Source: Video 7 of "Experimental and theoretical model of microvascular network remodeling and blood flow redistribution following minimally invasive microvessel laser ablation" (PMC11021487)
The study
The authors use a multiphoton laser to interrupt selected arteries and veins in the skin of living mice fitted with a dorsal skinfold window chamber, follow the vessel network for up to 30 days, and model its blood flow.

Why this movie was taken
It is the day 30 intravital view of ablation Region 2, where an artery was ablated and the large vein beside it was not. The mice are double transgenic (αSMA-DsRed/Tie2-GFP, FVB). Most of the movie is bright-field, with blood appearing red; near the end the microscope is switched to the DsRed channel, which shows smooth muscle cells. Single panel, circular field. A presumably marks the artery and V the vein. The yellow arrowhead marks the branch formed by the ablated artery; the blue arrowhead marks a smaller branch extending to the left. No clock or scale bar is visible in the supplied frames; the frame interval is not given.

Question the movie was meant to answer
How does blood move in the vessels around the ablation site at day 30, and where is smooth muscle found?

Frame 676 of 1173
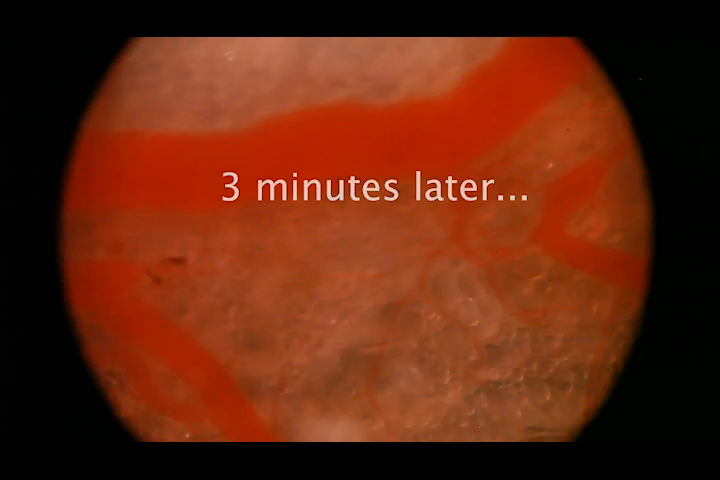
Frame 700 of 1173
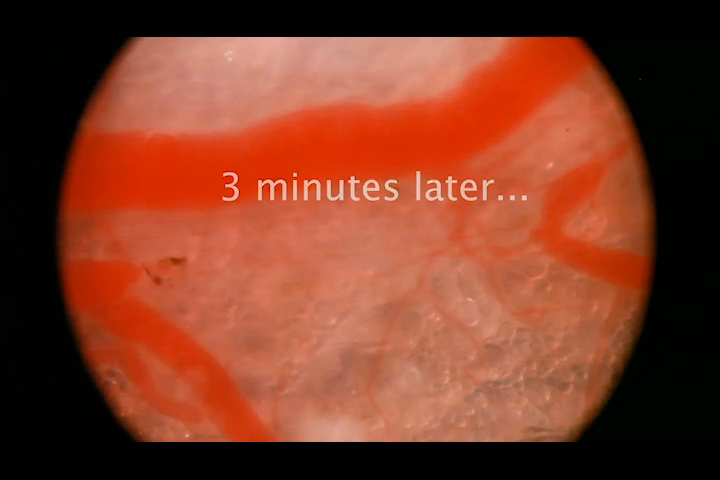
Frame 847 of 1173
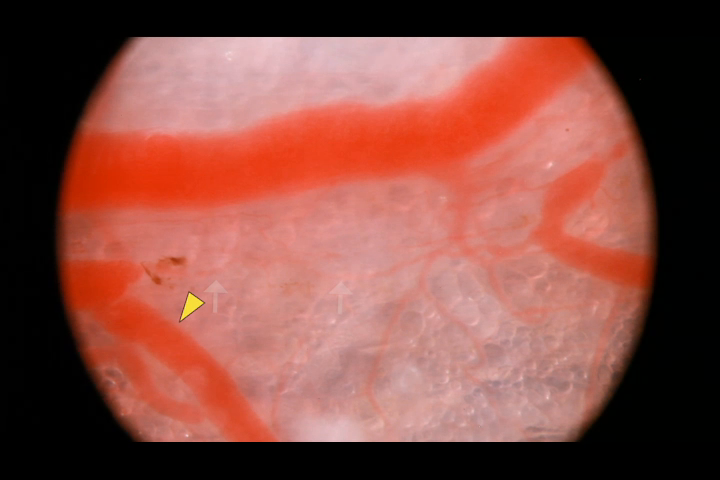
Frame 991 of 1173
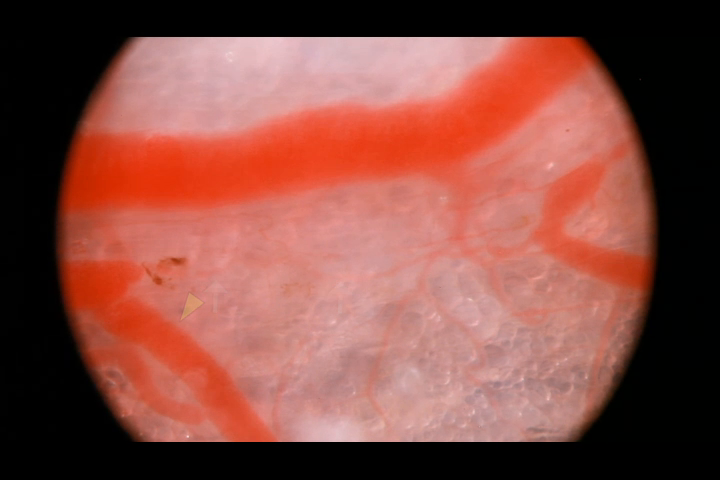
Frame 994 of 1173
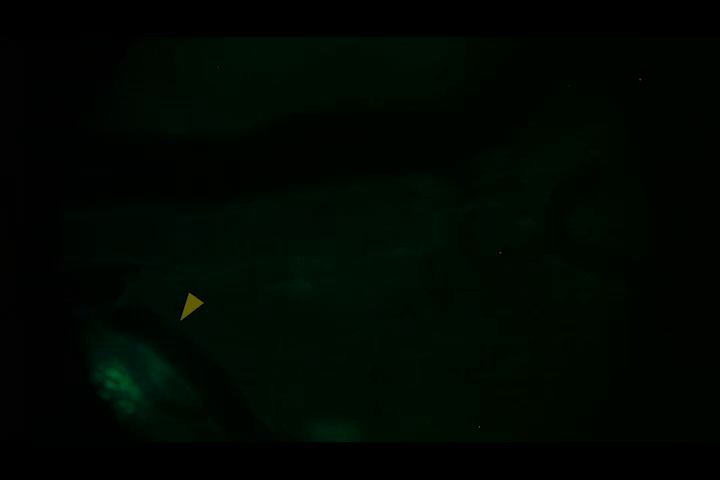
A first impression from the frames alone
The missing arterial segment appears bounded by a flowing branch point at each end. Seen: on one side the trunk ends where the yellow branch leaves; on the other the bent vessel makes a V whose point faces the gap, with both arms conducting. αSMA-DsRed lines both ends, with no paired walls between them. Inference: the artery was pruned back to the nearest perfused bifurcation on each side, since a no-flow segment loses its shear signal, so final gap length would be set by branch spacing rather than by the laser lesion. The notes treat the two ends separately and do not propose this rule.

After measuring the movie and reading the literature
Artery gap began at branch points, not pruned
In one mouse artery, the gap seen at day 30 ends near a branch on each side, but the laser burn already filled almost all of that stretch on day 0, so nothing shows that the artery shrank back to its branches.

The test that would settle the proposed rule, comparing lesion, final gap and branch spacing over many ablations with images from the first days, could not be run. What follows concerns one gap in one mouse.

The first reader saw, on day 30, an arterial gap ending at a branch on each side, and proposed that the dead artery had been pruned back to the nearest flowing branch points.

The geometry is largely right. The trunk stops just past the mouth of the yellow branch, the bent vessel's point faces it, and no muscular wall crosses between. Blood leaves the point along the upper arm in both stable windows; arrival by the lower arm is clear only in the earlier one, and in the later one lies within the range of random paths. The point is therefore a bend in a through-path, and the left end is a short stub, not exactly a branch point.

The explanation fails on timing. Fig. 1, region 2, shows this artery before and right after the laser: a short segment between a side branch and a bifurcation, with the burn reaching the bifurcation and coming close to the branch. On day 6 the blood column already ends at the branch and the V already touches the scar. The first reader named this as a refuting condition. Early loss of a short stub cannot be excluded.

The other two ablated arteries give mixed evidence. By eye, three of six ends lie at or near a branch, including Region 1's distal end; two do not, namely Region 1's proximal stump on day 6 and Region 3's wide tapering arm on day 30; one is unclear. Region 1 later reconnected, so it is an early test only.

The final gap does not keep the original branch spacing. Relative to the interval on its left it was 1.1 on day 0, 0.9 on day 6, 3.8 on day 23 and 4.9 on day 30. Only the left end's shift is resolved; the right end's ranges overlap. The authors report the changed branch angle; I found no statement of the widening. Recoil, junction sliding, uneven skin movement, which the paper mentions, or a changing vein ruler could explain it, and I cannot choose.

Low-flow vessel regression is itself known (PMC4401640). Verdict: the observation is partly confirmed and ordinary, explained by lesion placement in the paper's own Fig. 1; the pruning rule is not supported. Figs 4-9 were not opened.

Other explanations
1. Flow-dependent pruning to the nearest perfused bifurcation (first reader). For: 3 of 6 ends near branches; low-flow regression is known (PMC4401640, opened). Against: both Region 2 ends already in place by days 0-6; 2 of 6 ends not at branches; day 0 branch spacing does not predict the final gap ratio (1.1 to 4.9). About 0.1 as a contributor over a short stub, 0.05 as the main cause.
The next three concern only the later widening:
2. The left stump and its branch mouth shifted upstream (recoil of the cut artery or junction sliding). For: left interval fraction 0.32 (day 6) to 0.11 (day 30); branch goes from near perpendicular to about 45 degrees (by eye). Against: right-end shift not resolved; no strain map. About 0.3.
3. Uneven skin stretch or drift in the chamber, or remodelling of the vein used as ruler. For: tissue drift and skin movement are reported. Against: it must act mostly on the segment around the left vein and gap. About 0.5.
4. Landmark or vessel misidentification. Against: same vessel order in Fig. 1A, day 6, day 23 and Fig. 3. About 0.2.
5. Separately: an unseen collapsed artery in the gap. Fig. 3A,B show endothelial strands and few smooth muscle cells, not a walled artery. About 0.05.

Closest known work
Nearest opened: PMC11021487 (source). Same vessels; shows the lesion position, failed reconnection, capillaries from the ends and the changed angle. What is left as new is only an untested lead: the gap's larger share of local landmarks after day 6.
Opened: PMC4401640, developmental regression in mouse retina and zebrafish; low-flow segments stenose and endothelial cells retract into perfused neighbours. Same principle as the proposed rule; differs in developmental microvessels and no burn.
Not opened: PMC7909651 (abstract opening), model of bifurcation persistence in flow-mediated remodelling; PMC13561423, shear, diameter and pressure in pruning.
Four searches showed no title or abstract opening on arterial gap length versus branch spacing after ablation; a narrow search.

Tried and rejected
Frame-difference energy map: driven by vessel edges, refractile cells and focus, and some test boxes were set in display coordinates; not used. First kymographs, frames 301-621: dominated by two focus jumps; replaced by shorter windows with a random-path null, one of which (515-621) was still unusable. Absolute gap length in mm: rejected, scale bars disagree. Fig. 2 whole-chamber panels: too coarse. Not run: stub length at day 0, Region 1 and 3 branch distances in numbers, mice A-D, Figs 5-7.

